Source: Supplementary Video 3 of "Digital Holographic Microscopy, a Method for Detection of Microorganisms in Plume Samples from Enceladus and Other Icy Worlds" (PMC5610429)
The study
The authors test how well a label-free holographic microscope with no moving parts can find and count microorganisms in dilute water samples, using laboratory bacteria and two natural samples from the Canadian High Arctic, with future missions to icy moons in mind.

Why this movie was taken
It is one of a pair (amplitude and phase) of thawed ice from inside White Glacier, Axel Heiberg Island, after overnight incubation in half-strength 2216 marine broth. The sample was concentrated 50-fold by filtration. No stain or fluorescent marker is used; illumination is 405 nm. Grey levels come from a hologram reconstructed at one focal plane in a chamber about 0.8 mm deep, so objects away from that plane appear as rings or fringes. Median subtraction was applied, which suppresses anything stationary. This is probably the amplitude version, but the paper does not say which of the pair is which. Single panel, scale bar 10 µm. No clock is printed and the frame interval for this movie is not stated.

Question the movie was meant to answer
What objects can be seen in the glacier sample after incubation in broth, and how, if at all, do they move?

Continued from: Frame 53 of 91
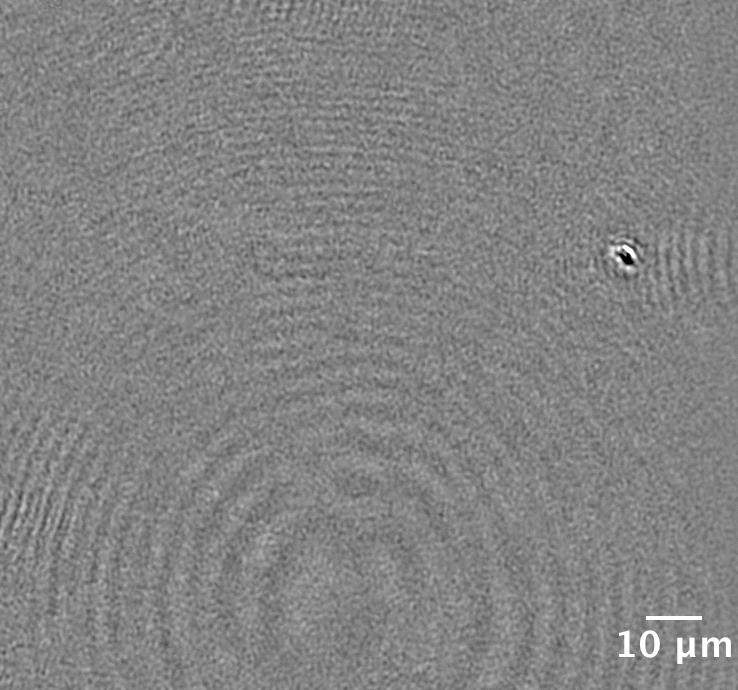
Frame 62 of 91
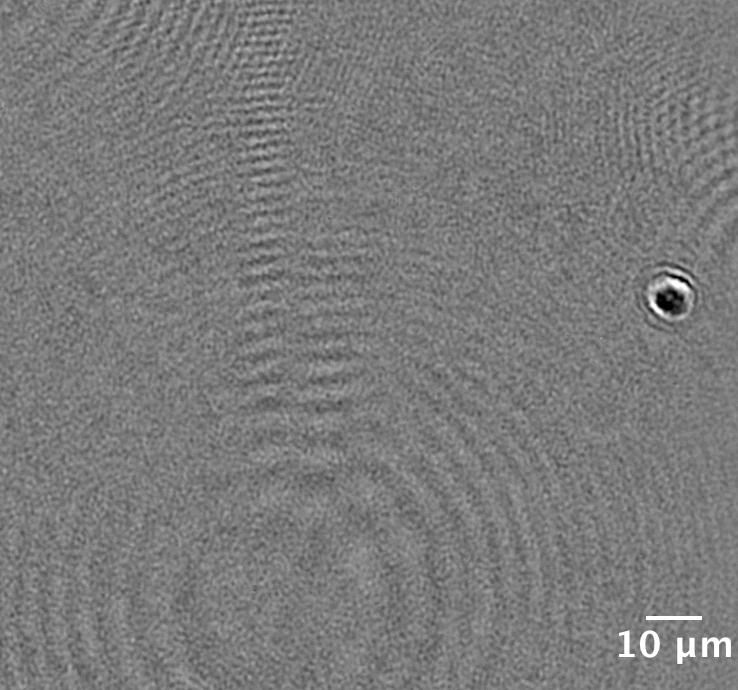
The compact cell has resumed a run and swims obliquely through the focal plane. It travels about 11 µm toward the right margin in a nearly straight line, and while it is sharpest its slanted core lies roughly along that path, the most direct view yet of a rod swimming lengthwise. Its bright ring then widens from about 3 to 8 µm and the core rounds as it leaves focus on the far side. It covers more than 25 µm in depth meanwhile, so most of this run is along the viewing axis and its short, rounded outline comes from foreshortening.

The right-margin cell continues about 24 µm upward at nearly constant depth; the curved and crossed fringes that finally appear there probably come from another cell joining it. The left-margin cell's scatter leaves the field.

The deep body stays in place sideways while a narrow fan strengthens above it, its fringes finer with distance from the body. Parts of this anchored body probably shift and redirect its scattered light.

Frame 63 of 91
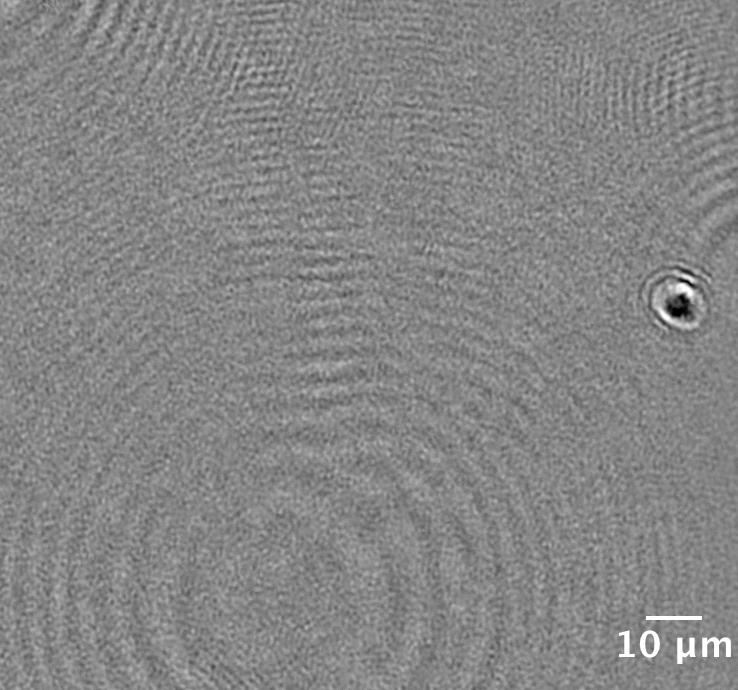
The compact cell is still swimming, mostly away from the focal plane and only slowly across it. It advances about 1.8 µm along its earlier course and some 4 µm in depth, while its ring widens from about 8 to nearly 10 µm and becomes lopsided, with the dark core nearer the leading edge. A rod tilted to the viewing axis would scatter unevenly like this, so the cell is heading obliquely into depth.

The deep body stays in place, but its fan weakens along its old line, broadens and shifts several degrees toward the compact cell's side. A small movement of part of the body would do this, whether active or driven by Brownian motion.

Beyond the right margin, a clearer set of arcs now crosses the upright fringes and spreads from a lower source. A second body lies there, more than 400 µm away in depth from the first. Fringes also strengthen at the upper left corner. They probably come from the long rod that left through the top margin, now heading back in at the same depth after turning outside the field.

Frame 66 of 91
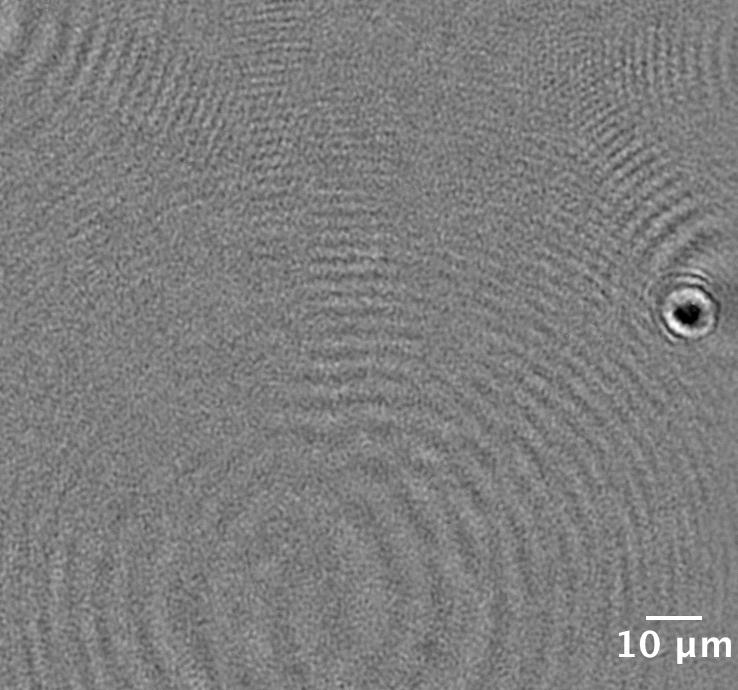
The compact cell keeps heading into depth, though it now probably swims more slowly. It moves only about 2 µm sideways and some 4 µm further from the focal plane over two new images, roughly half its pace on the run through focus. Its ring stays near 10 µm wide but becomes more even around a centred dark core. Its foreshortened axis keeps nearly the same direction, so this is not a turn; a small change in tilt or the growing defocus could even out the ring.

The second body beyond the right margin is now clearer: its arcs come several micrometres closer to the compact cell and narrow into an oblique fan, so it approaches while rolling or turning. The upper-left body moves about 9 µm down its margin, roughly across its fan, as a lengthwise-swimming rod would.

The deep body's fan shifts slightly further toward the compact cell's side, while its arcs strengthen there and fade opposite. The body as a whole does not move, so this reflects changes within it and does not show swimming.

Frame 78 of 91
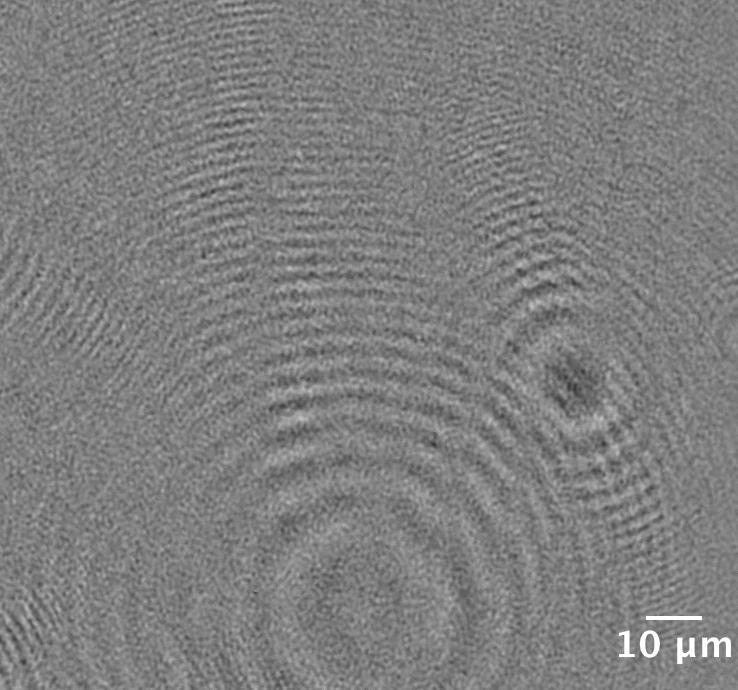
The compact cell does not turn: it holds nearly its earlier heading, travels roughly 8–9 µm across the field and leaves at the right margin, while its fading, broadening ring shows that it also swims about 20 µm further from the focal plane.

The second cell emerges from beside it and swims the opposite way, covering about 18 µm once its core is traceable. Neither visibly deflects, as expected because they pass nearly 200 µm apart in depth. Its fringe axis swings widely, then settles at nearly a right angle to its path, as expected if the rod steers and swims lengthwise. The fan on both sides fits a straight rod, and brought to focus it is one, about 5–6 µm long. The upper-left cell continues down its margin, roughly 35 µm.

The deep body's fan broadens and swings back away from the compact cell's side, and its inner arcs strengthen. It stays at the same place and nearly the same depth, so it is not approaching focus: part of an anchored body is probably changing shape or position.

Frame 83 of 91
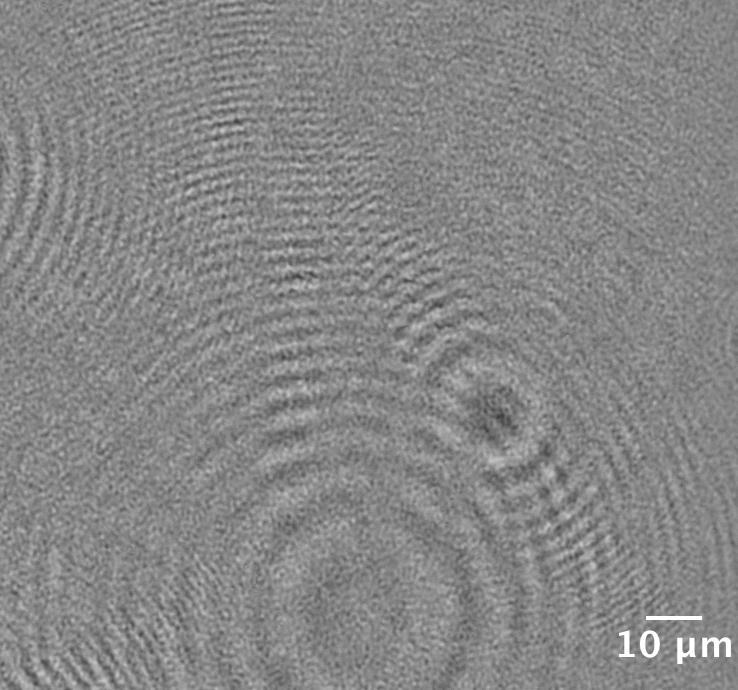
The second cell is swimming steadily while its body wobbles about its heading. It covers about 15 µm toward the space above the deep body on a nearly straight path at constant depth, yet its fringe axis rocks back and forth through roughly 20–25° around a mean close to right angles to that path. A rod driven lengthwise would behave this way: in known flagellated bacteria, the flagellar bundle pushes the body off axis, so that it wobbles as it swims (PMC6126814). Brownian rotation could add to the rocking. Its earlier axis swing may therefore have been partly wobble rather than steering.

The deep body stays in place at the same depth, its scatter hardly changing, as expected of attached material that is for now quiet.

At the left margin, strong arcs come into view while their fan swings. They come from the upper-left cell, whose body is now some 20 µm outside the field; it has almost stopped advancing and its outline shortens, so it is probably turning. Another fan sweeps in from beyond the lower-left corner, probably from a further cell that cannot be matched to an earlier one.

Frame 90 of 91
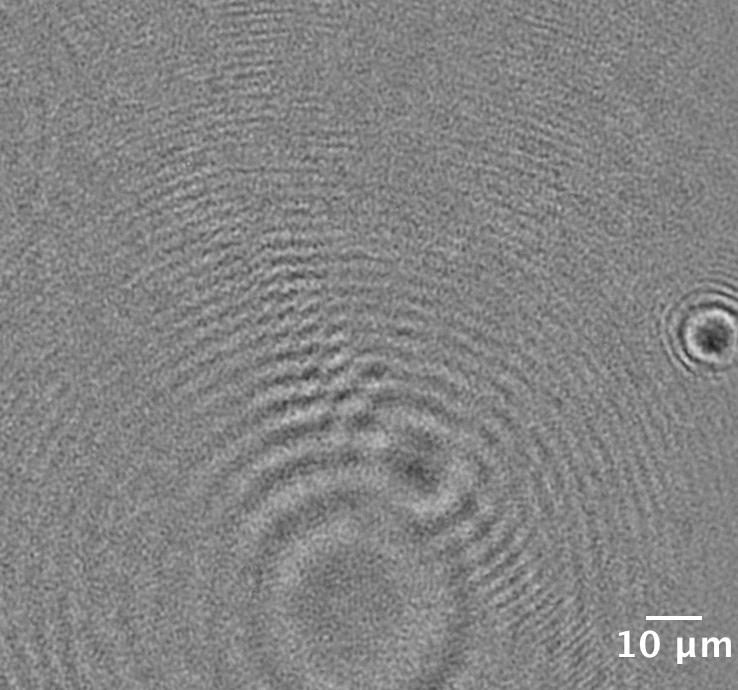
Active swimming in the thawed ice continues to the end of the recording, with a second cell crossing and another arriving. The second cell travels about 16 µm toward the deep body while its fringe axis swings by roughly 20° and returns, ending almost at right angles to its overall path. This supports the earlier reading of a rod driven lengthwise while its body wobbles, although its last step bends more steeply and may begin a gentle turn. It passes more than 300 µm from the deep body in depth.

A cell with a dark, round core edges in at the right margin, moving about 4 µm inward and slightly upward while it climbs more than 10 µm toward the focal plane. It is probably the compact cell returning after a turn, because it appears within a few micrometres of where that cell left and at nearly the same depth, though it was out of sight in between. Its outline shortens from about 4 to 2 µm as it tilts toward the viewing axis.

The deep body shifts no more than 2 µm, while its inner arcs strengthen on one side, so part of it still changes; powered swimming is not shown. The cells at the left side no longer scatter strongly into view, having moved away or rotated.

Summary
Microbes that survived inside White Glacier ice, probably flagellated bacteria, swim actively after thawing and a night in nutrient broth. In known bacteria, ion gradients turn flagella that push the body forward while it counter-rotates (PMC10866024); flagella are not visible here.

In frames 1–16, overlapping scattering resolves into several bodies on separate courses, travelling along their long axes. One, a bent filament about 24 µm long, advances through about frame 44 while its bow and scattered fan repeatedly swap sides, as a rolling body would. The upper-left cell turns by about 60° around frames 20–25 and exits on the left, and the compact cell turns and runs by frame 28. That cell later tilts toward the viewing axis (frames 44–53), swims obliquely through the focal plane (frames 53–62), and leaves by frame 78, still moving into depth; it probably re-enters by frame 90. A second cell then swims steadily while wobbling. One deep, irregular body stays in place throughout. About a quarter of the frames repeat the previous image and no interval is given, so no speeds or turning rates follow.

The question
The movie answers most of it. Brought to focus, the objects are straight rods about 5–10 µm long and one bent filament of about 24 µm, spread over several hundred micrometres of depth, plus an anchored body 20–25 µm across, of uncertain nature. Movement is clear: frames 9–44 show different headings, individual turns and lengthwise travel. Frames 26–44 show two cells at the same depth moving in different directions, which shared or layered flow cannot explain and Brownian motion explains poorly. Frames 53–62 give the most direct view, a slanted core moving along its own axis. Identity and total number remain unresolved, because cells leave and return. Stationary cells may have been removed by median subtraction, so the motile fraction cannot be judged. Nor can the movie show whether cells swam before broth was added.

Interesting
First, the bent filament's fan stays on its concave side as it swaps over at nearly every new image (frames 1–44), at constant depth, showing a curved body that turns over as it swims. Confidence in rolling is high, in its rate low, since sampling could hide whole turns. Faster recording, with flagellar staining or electron microscopy, would test what drives it and whether it is one cell or a chain.

Second, the compact cell's apparent slowdowns (frames 44–78) largely reflect travel in depth: it crosses more than 70 µm along the viewing axis while moving little sideways. Its turn at frames 20–28 and some slowing after frame 63 remain. Confidence in the depth travel is high, in the slowing low. Tracking many cells in three dimensions, with and without a nutrient gradient, would test for chemotaxis.

Third, the deep body changes its scattering without travelling (frames 1–90), while neighbours pass at other depths. It is probably attached at or near a chamber wall and could be a tethered filament, a cluster of cells or debris. Confidence in attachment is moderate, in its identity low. Killed controls and DNA staining would help decide.

